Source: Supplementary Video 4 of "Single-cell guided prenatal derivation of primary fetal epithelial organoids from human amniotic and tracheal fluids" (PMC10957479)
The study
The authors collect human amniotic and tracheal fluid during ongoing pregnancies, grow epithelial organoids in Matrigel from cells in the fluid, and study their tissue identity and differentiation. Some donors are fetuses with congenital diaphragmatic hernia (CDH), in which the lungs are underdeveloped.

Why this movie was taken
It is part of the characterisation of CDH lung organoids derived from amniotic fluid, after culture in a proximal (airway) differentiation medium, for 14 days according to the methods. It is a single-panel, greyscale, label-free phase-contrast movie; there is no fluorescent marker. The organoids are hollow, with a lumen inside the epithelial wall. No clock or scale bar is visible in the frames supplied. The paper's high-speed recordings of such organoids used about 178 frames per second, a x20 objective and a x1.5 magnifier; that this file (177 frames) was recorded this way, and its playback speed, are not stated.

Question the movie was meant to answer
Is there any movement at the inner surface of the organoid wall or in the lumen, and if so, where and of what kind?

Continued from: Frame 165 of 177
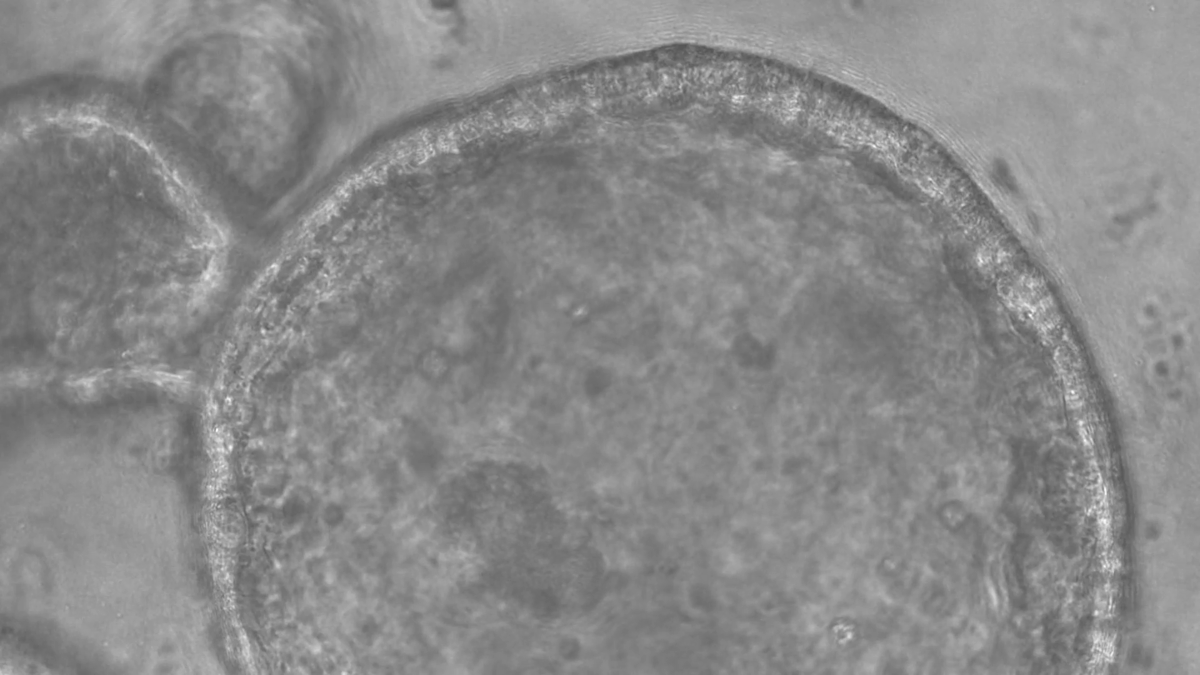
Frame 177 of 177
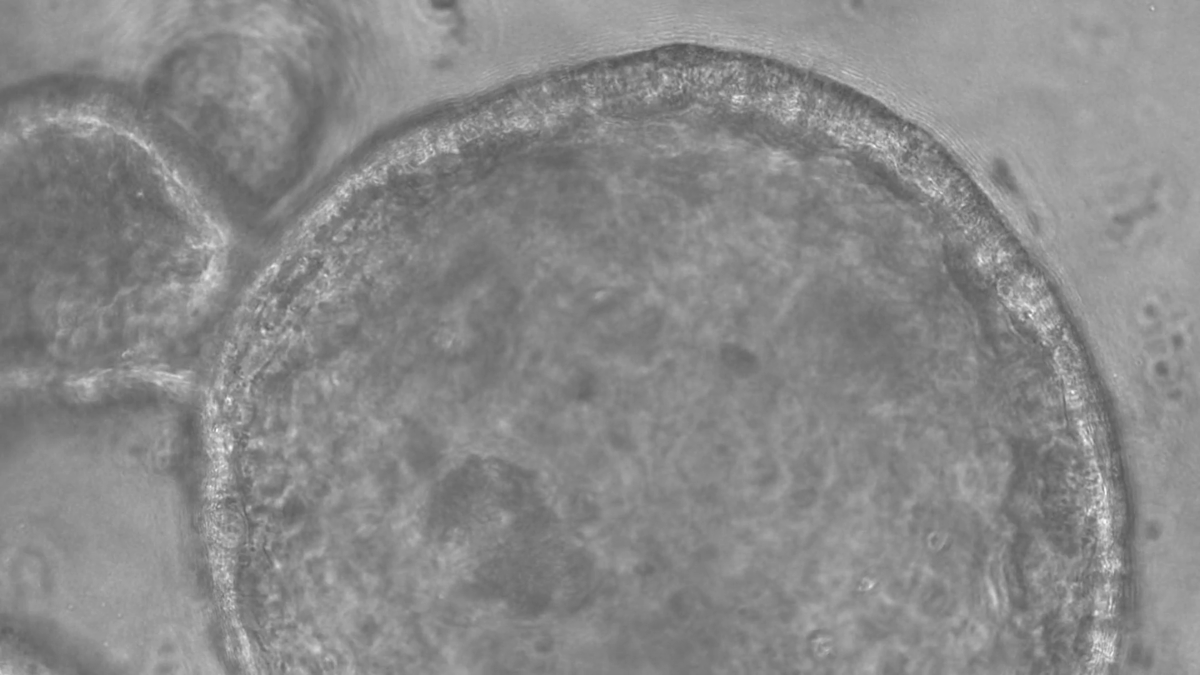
The luminal fluid is still circulating clockwise as the movie ends, without a pause or reversal. The refractile body rises and crosses over the top of the loop, the ring-like body climbs behind it, and the granular cluster moves inward and slightly down. Bodies near the far wall descend inward nearly twice as far as the cluster, again suggesting faster transport toward the epithelium if depths are comparable. The small body above the mass moves at about three-quarters or more of the cluster's pace.

The mass's leading cap darkens and sharpens again while a pale gap widens behind it and the trailing lobe fades. That alternation favours a soft, perhaps mucus-like aggregate rolling through focus, though the lobes may be separating.

The inner border flickers to the last frame, around the visible arc of a wall that otherwise stays still. The movie therefore shows driven, probably three-dimensional transport in the lumen next to a rhythmically active surface. Multiciliated cells in this CDH-derived epithelium are the likely motor; ciliary staining or closer imaging of the apical surface would test that.

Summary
The organoid is an inflated epithelial cyst whose lumen holds fluid, a large soft aggregate and smaller bodies, some perhaps shed cells. In airway epithelium, multiciliated cells move such fluid with dynein-driven cilia; here they are the likely motor, because the inner border of the wall flickers rhythmically beside the flow.

Circulation is evident by frame 10 and continues clockwise to frame 177, without reversal. The aggregate descends from beneath the upper wall, moving inward (frames 1–44). It then passes below the vortex centre as its long axis flattens (frame 80), and reverses its slant by frame 126 as it nears the ascending side. One refractile body, later resolved as a granular cluster, rises beside the centre at the start, crosses over the top and sinks from about frame 106. A small body beneath the centre goes the other way round, up the ascending side and over the top, so material near the core completes about half a turn.

The flow is slowest in the core, roughly twice as fast farther out and beside the side walls, and fastest just inside the dome. It is non-rigid and probably three-dimensional. The aggregate changes shape without proven breakage. The wall and the outlines of neighbouring organoids stay in place, but the contents of the largest neighbour drift too.

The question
The movie answers this with yes for both places. In the lumen, suspended material follows a clockwise loop through the visible part of the cavity, with net transport rather than back-and-forth motion. Frames 1, 44, 80, 115 and 177 show the aggregate descending and crossing; frames 1–165 show the granular body rising, crossing and descending; frames 126–177 show others turning over the top.

At the inner wall, the border flickers about once every three to five frames along most of the visible arc, throughout the movie. The lumen, the background and the interior of the neighbouring organoid lack this rhythm. The paper's recording of beating cilia in comparable organoids (Supplementary Video 3) flickers at nearly the same rate per frame. Beating cilia are therefore the best reading, although single strokes are not resolved and such sparse sampling could disguise a faster rhythm. A soft patch inside the dome also sways back and forth without leaving, perhaps tethered mucus. At 178 frames per second the flicker would be about 36 to 60 beats per second, above the 6 to 20 reported for human airway organoids [PMC10296877], so the file probably spans a few seconds rather than one.

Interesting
1. One dominant swirl crosses the visible lumen, although patches of the wall flicker at different rates. Circular movement of luminal fluid and mucus also occurs in ciliated nasal organoids [PMC7349680]. Beat directions may be coordinated without a shared rhythm, or one strong ciliated patch may dominate. Confidence: high for the swirl, fairly high for rhythmic surface motion, moderate for cilia as its cause. Test by mapping beat direction in high-speed wall imaging, staining cilia and basal bodies, and arresting dynein.

2. The aggregate turns and changes shape yet largely holds together. It may be viscoelastic mucus, perhaps with cell debris, implying secretory activity. Confidence: moderate for a cohesive body, low for mucus; tilt and defocus explain some changes, and the lobes may be separating at the end. Test with MUC5AC and MUC5B staining, mucolytic treatment and bead microrheology.

3. Granular, rounded bodies circulate in the fluid. They could be cells shed from the wall, reflecting normal turnover, or stress from culture or CDH. Confidence: low, because debris remains possible. Test with nuclear, epithelial and viability dyes, comparing shedding and swirl speed with non-CDH organoids.

